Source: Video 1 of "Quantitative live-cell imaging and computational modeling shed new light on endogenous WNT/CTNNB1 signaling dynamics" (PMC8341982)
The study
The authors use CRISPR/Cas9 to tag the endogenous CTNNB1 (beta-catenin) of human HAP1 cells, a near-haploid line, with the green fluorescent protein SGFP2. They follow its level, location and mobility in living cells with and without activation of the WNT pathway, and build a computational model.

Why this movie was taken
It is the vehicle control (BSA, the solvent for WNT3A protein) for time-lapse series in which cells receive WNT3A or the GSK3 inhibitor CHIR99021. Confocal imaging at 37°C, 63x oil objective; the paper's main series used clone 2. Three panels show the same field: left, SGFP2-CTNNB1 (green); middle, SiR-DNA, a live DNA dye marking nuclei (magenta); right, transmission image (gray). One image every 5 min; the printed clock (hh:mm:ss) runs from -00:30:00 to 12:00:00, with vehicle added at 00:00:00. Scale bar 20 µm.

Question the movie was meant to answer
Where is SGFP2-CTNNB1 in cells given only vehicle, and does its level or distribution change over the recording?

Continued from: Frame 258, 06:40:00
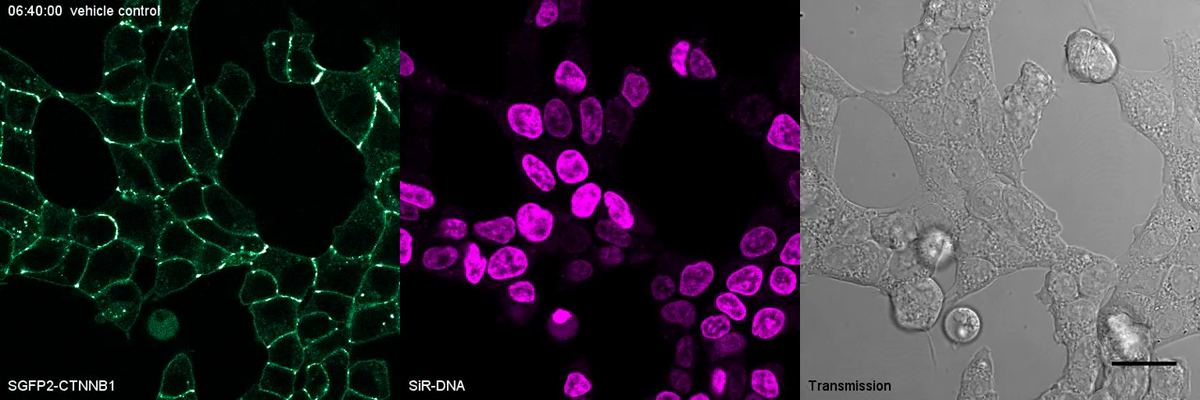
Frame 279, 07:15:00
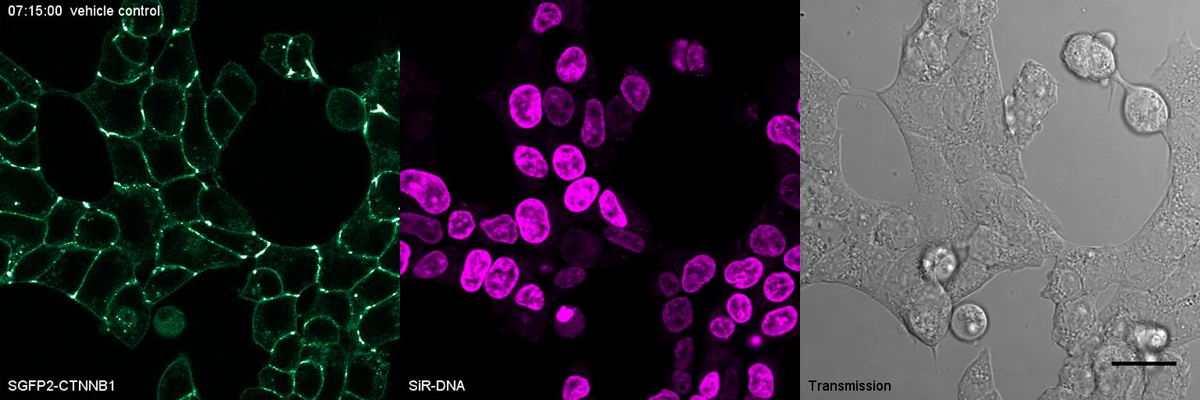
At the edge of the large open space, the spread cell with the coarsened nucleus enters mitosis. Its chromatin is in condensed clumps by 06:45 and an irregular cluster by 07:00, faint because this nucleus took up little SiR-DNA, so it is in prometaphase rather than dying. The cell narrows by 06:50, is almost spherical by 07:00, and stays tied to its neighbour by a thin strand, as expected when a rounding cell draws in its margins but keeps some adhesion. Its SGFP2-CTNNB1 looks diffuse with a thin rim, probably because rounding reduces contact area, and this single cell is no evidence of WNT activation.

The two-nucleus pair at the strand's other end becomes lobed and blebs, and its nuclei dim and turn irregular, while the contact between them stays bright. They may be lifting off or becoming unhealthy.

In the left cluster, the notched and narrowed nuclei regain smoother outlines, supporting reversible squeezing. The margin cell below flattens, and a SGFP2-CTNNB1 ring around a small DNA patch appears inside its outline by 07:05. A similar patch has come and gone there since the nearby division, so a second cell probably still overlaps it or lies within it. Elsewhere, CTNNB1 stays junctional and interphase nuclei dark.

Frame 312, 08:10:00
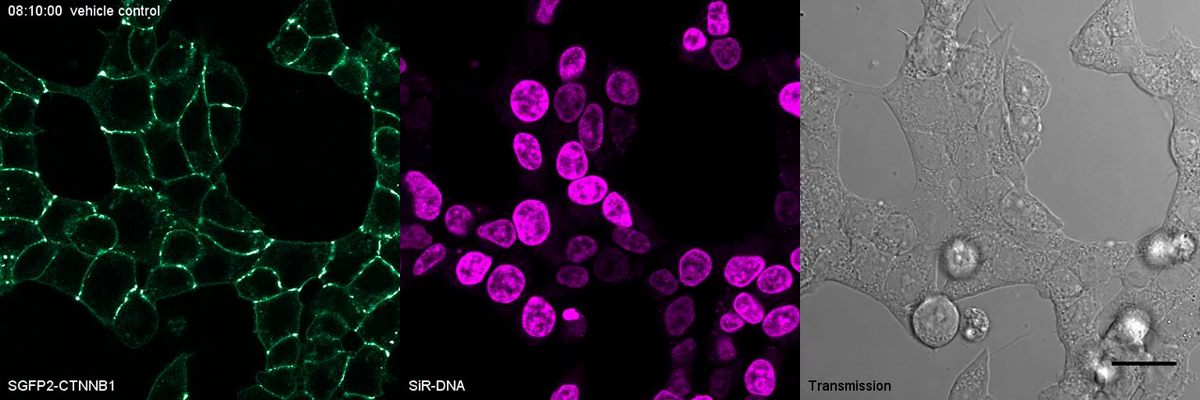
The prometaphase cell at the edge of the open space divides. At 07:25 it is two bodies joined by a narrow neck, each with its own small chromosome set, so segregation succeeded, about 40 minutes after its chromosomes condensed. By 07:40 the daughters have elongated and begun to flatten along the strip. Their diffuse SGFP2-CTNNB1 gives way to bright contacts as the strip re-forms, so that signal was a transient effect of rounding. The neighbouring pair stops blebbing and flattens from 07:35, showing three sharp nuclei, so these cells had lifted rather than become unhealthy.

The detached apoptotic sphere abruptly shrinks between 07:45 and 07:50, losing its diffuse SGFP2-CTNNB1 but keeping condensed DNA. Its membrane probably ruptured and released soluble protein, as in secondary necrosis. New refractile bodies at the right colony edge and below suggest further deaths, or remnants carried in.

The nearby margin cell becomes a dome, with a large granular nucleus in the section by 08:10, possibly early prophase. Interphase nuclei remain dark for CTNNB1 eight hours after vehicle.

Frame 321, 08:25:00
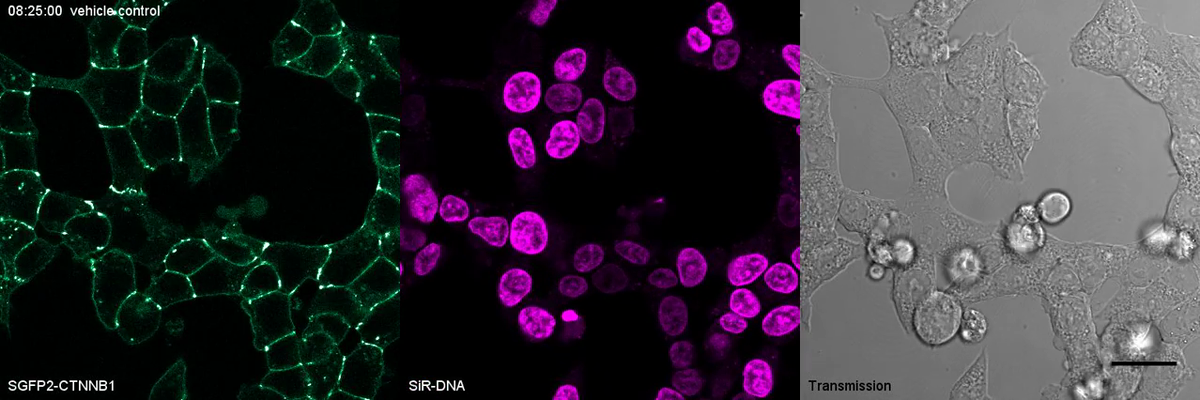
Two or three cells fail within minutes, most likely by apoptosis, and the tissue beside the large open space opens up. On the strip, the cell at the free edge crumples its nucleus and swells a smooth bleb by 08:15, then becomes a refractile sphere by 08:20. Its neighbour's nucleus rounds up by 08:20, still without separate condensed chromosomes, and leaves the section by 08:25, when refractile bodies with diffuse SGFP2-CTNNB1 sit at the edge. The neighbour has probably rounded and is dying too, though its DNA was not seen to collapse.

In the left cluster, another nucleus vanishes by 08:15 as its cell forms SGFP2-CTNNB1-filled blebs.

As the strip cells retract, their contacts disappear and a concave free edge forms, probably shaped by tension in the survivors. The remaining strip holds. One surviving nucleus becomes notched as its cell shifts.

The domed margin cell keeps a textured nucleus, so early prophase is less likely. Surviving cells keep CTNNB1 junctional and nuclei dark despite the deaths.

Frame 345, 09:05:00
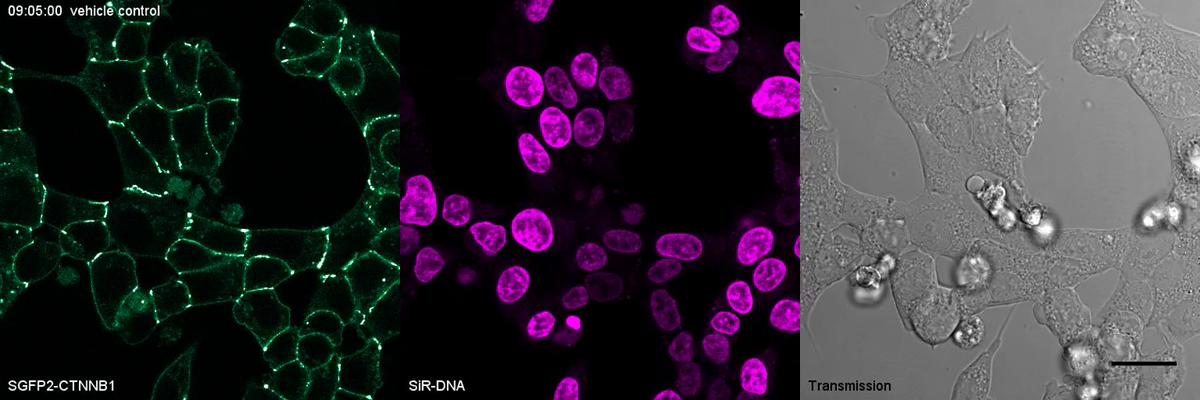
After the deaths, the survivors reoccupy the vacated edge: the concave gap below the upper colony shrinks, mostly after 08:45, as cells spread toward the refractile remnants. This is probably lamellipodial spreading plus edge tension. On the strip, one nucleus turns angular at 08:30, bean-shaped by 08:35, then smooth and elongated along the strip by 08:45. Its chromatin stays interphase-like, so its cell is probably being stretched into place.

The dying cells fragment into clustered blebs that keep diffuse SGFP2-CTNNB1 but only weak SiR-DNA signal in this section, supporting apoptosis without locating their chromatin. A dense DNA ball beside the strip at 08:50 only passes through the section, probably a drifting remnant.

In the domed margin cell, a bright SGFP2-CTNNB1 ring stands out from 08:35, and a small, dim nucleus appears inside it at 08:45 to 08:55. The ring is therefore the border of a second, living cell, overlapping or enclosed, and the margin cell's own nucleus narrows beside it, probably squeezed, which further weakens early prophase. No new division is clear. Nine hours after vehicle, living cells keep CTNNB1 junctional and interphase nuclei dark.

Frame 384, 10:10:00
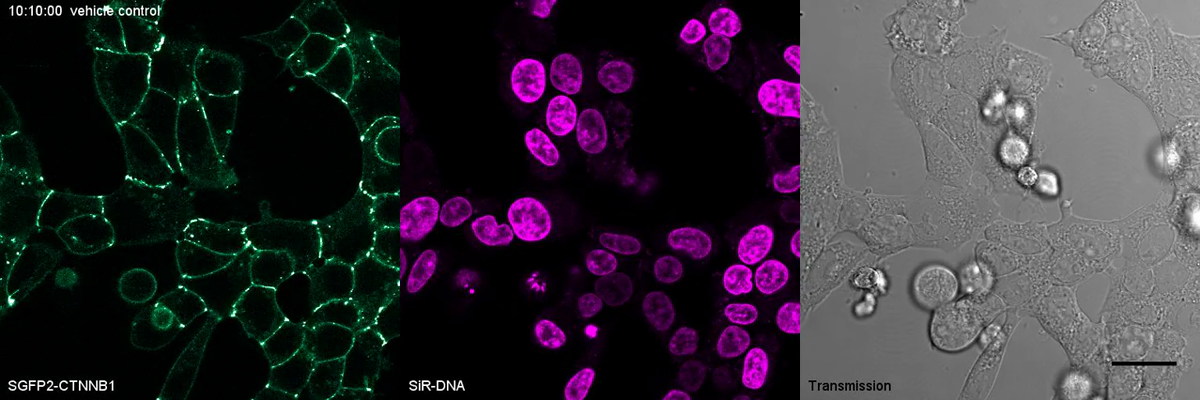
A cell at the margin, beside the domed cell, enters mitosis but has not reached a plate. Its chromatin turns granular and irregular by 09:25 and separates into condensed chromosomes by 09:35, so the envelope probably broke down around then. By 09:45 the cell is a sphere outlined by a thin, continuous SGFP2-CTNNB1 rim. Chromosomes are still scattered in the section at 10:10. One earlier cell aligned its chromosomes faster, but others here needed 35 to 40 minutes from condensed chromosomes to cleavage, so this is not clearly a delay, and a tilted spindle leaving the section could hide a plate.

In the upper colony, one interphase nucleus vanishes between 09:35 and 09:45 and a rough refractile body appears over the same spot, becoming two bright spheres by 10:10. Apoptosis with extrusion is likelier than division, given the lumpy surface and speed, but its DNA was not seen. Neighbours stretch across the site and keep their contacts.

The older dying cells round their blebs into smooth spheres, and a dense DNA ball passes briefly through the section, strengthening apoptosis. Interphase nuclei remain dark for CTNNB1 ten hours after vehicle.

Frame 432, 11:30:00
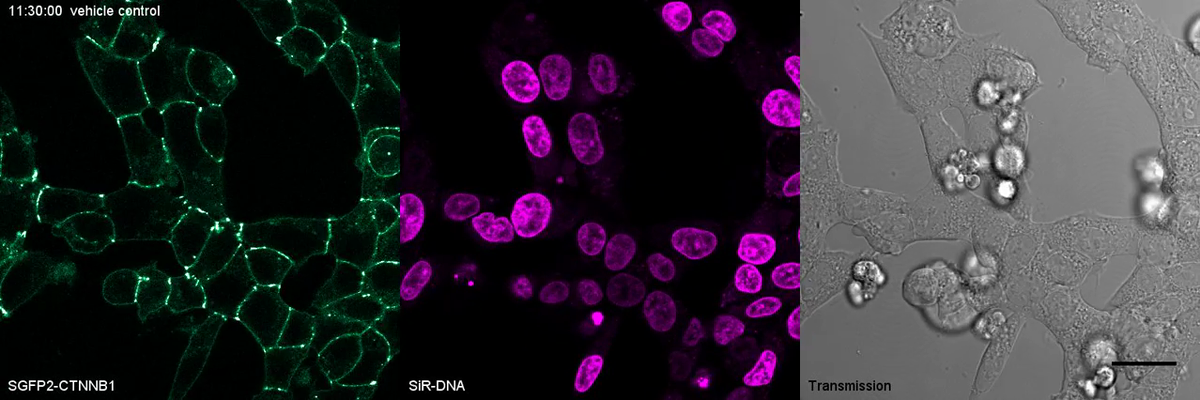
The margin cell finishes its division, while an upper-colony cell dies by apoptosis. The margin cell's scattered chromosomes become a wide, two-lobed mass by 10:20, probably anaphase or telophase, as the sphere in the section becomes suddenly smaller. One small nucleus then decondenses, textured by 10:50; the second daughter stays outside the section. The division took about 40 minutes, like the others.

The domed cell beneath it more likely squeezes past its neighbours than divides. Its nucleus narrows by 10:30 and leaves the section as the cell bulges outward into a sphere. At 11:10, as the sphere shrinks back, an elongated, textured nucleus spans the neck; it is about as large as before and darker for SGFP2-CTNNB1 than the cytoplasm. At 11:15 two bright edges joined at their ends fit a flattened nucleus better than anaphase, and no condensed chromosomes came before. Division outside the section cannot be excluded. The ringed cell meanwhile takes its own place in the row by 11:20, with an interphase nucleus, so it had stayed alive.

The dying cell's nucleus is interphase-like at 11:05, one dense mass at 11:10, a crescent at 11:15, and essentially gone from the section by 11:30, as the body rounds and blebs. Its SGFP2-CTNNB1 turns diffuse, while neighbours re-form a contact across the site, consistent with extrusion. Surviving interphase nuclei remain dark for CTNNB1 and contacts stay bright.

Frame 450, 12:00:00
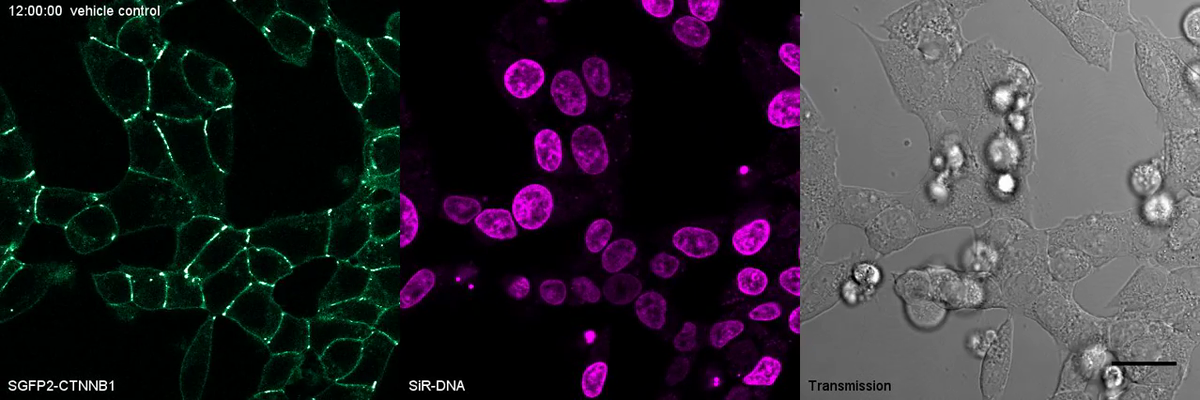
Cells at the margin are re-adhering. The cluster there flattens, mostly after 11:45, and its outermost rounded cell becomes angular. Three small, textured nuclei sit in a row, separated by ladder-like SGFP2-CTNNB1 contacts: a recent daughter, the cell that had been ringed, and their neighbour. One rounded cell below them has yet to flatten, and its identity is unclear.

In the upper colony, the survivors have closed the apoptotic site: a long, straight, bright contact joins them while the extruded blebs draw together into a few bodies. An indented nucleus there becomes a smooth oval, so squeezing is again reversible. Where a rounded body had been sitting, a new SGFP2-CTNNB1 ring with only faint DNA specks now lies inside a cell's outline, either an overlapping cell or a body taken up. The paired refractile bodies at the right edge are probably apoptotic remnants, since dense DNA balls coincide with both at 11:35.

Twelve hours after vehicle, living cells still hold CTNNB1 mainly at contacts and interphase nuclei stay dark, despite repeated division, death and deformation. Signal over the colony is about 10 to 15% lower than at the start, which bleaching could explain, and there is no rise. Destruction of non-junctional CTNNB1 therefore probably continued throughout, and clear nuclear accumulation in WNT3A- or CHIR99021-treated cells would be hard to blame on time or imaging.

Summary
CTNNB1 in these HAP1 cells behaves as a WNT-off pool: most visible protein sits at cell-cell contacts, probably bound to cadherins. From other work, the destruction complex removes the rest. This pattern held from -00:30 to 12:00 while the colony changed constantly. Cells divided repeatedly, cleaving near 00:30, 01:00, 02:30, 03:50, 04:20, 05:00, 05:15, 07:25 and 10:15. Where it could be timed, condensed chromosomes to cleavage took about 35 to 40 minutes, except in the first cell, which needed at least an hour. Dividing cells kept a thin SGFP2-CTNNB1 rim or outline when in the section, then respread and re-formed contacts; two daughters took about an hour (05:15-06:15). Other cells died, probably by apoptosis, from about 01:15, with a cluster at 08:15-08:25 and another death at 11:10; one at 01:50 already had condensed chromosomes. Their blebs held diffuse SGFP2-CTNNB1, while neighbours closed most gaps. Contacts also persisted as cells stretched around open spaces and nuclei indented and recovered.

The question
In vehicle-treated cells, SGFP2-CTNNB1 is mainly at cell-cell contacts, with a faint cytoplasmic haze and darker interphase nuclei. Its distribution does not change: nuclei are as dark at 12:00 as at -00:30, about a third of the surrounding cytoplasm. Its level does not rise; signal over the colony falls about 10 to 15%, with bleaching a plausible cause. The pooled measurements in the study's companion movies agree, with BSA and DMSO medians drifting slightly down. By contrast, in the WNT3A movie nuclear signal rises several-fold by 05:00, and the CHIR99021 movie shows a similar change, so a response of that size would have been visible here. Stronger diffuse signal appeared mainly in rounded or domed cells and dying cells, so it does not indicate WNT activation. The answer is clear for location and for the absence of accumulation; small or single-cell changes remain uncertain, because cells moved, changed height and entered or left the single optical section.

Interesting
First, SGFP2-CTNNB1 rings recur inside cell outlines. On a bridge daughter (05:35-06:15) the ring opened as the cell flattened, so simple overlap can make one. In a margin cell, a second nucleus or ring came and went from 01:50, after a daughter disappeared there, until 11:10, when a ringed cell emerged alive; I cannot tell whether it was the same cell throughout. Entosis, which can follow mitosis and uses cadherins and ROCK [PMC11059358], is possible but unproven. Z-stacks with a membrane marker, with and without ROCK inhibition, would help.

Second, deaths recur, one apparently during mitosis at 01:50, and refractile bodies are plentiful by 12:00. Light or SiR-DNA could stress these cells: in other human cells the dye causes DNA damage responses well below 1 µM [PMC5962532]. This is unproven here, since most mitoses were of similar length and remnants also drift in. Varying dye and light dose, with caspase and γH2AX readouts, would test it.

Third, apoptotic bodies retain diffuse SGFP2-CTNNB1 for hours, then one loses it abruptly at 07:45-07:50. I am fairly confident that its membrane ruptured, but whether the retained protein was intact or a caspase-cut, SGFP2-bearing fragment is unknown. Propidium iodide imaging would test rupture; blots with and without caspase inhibition would test cleavage.

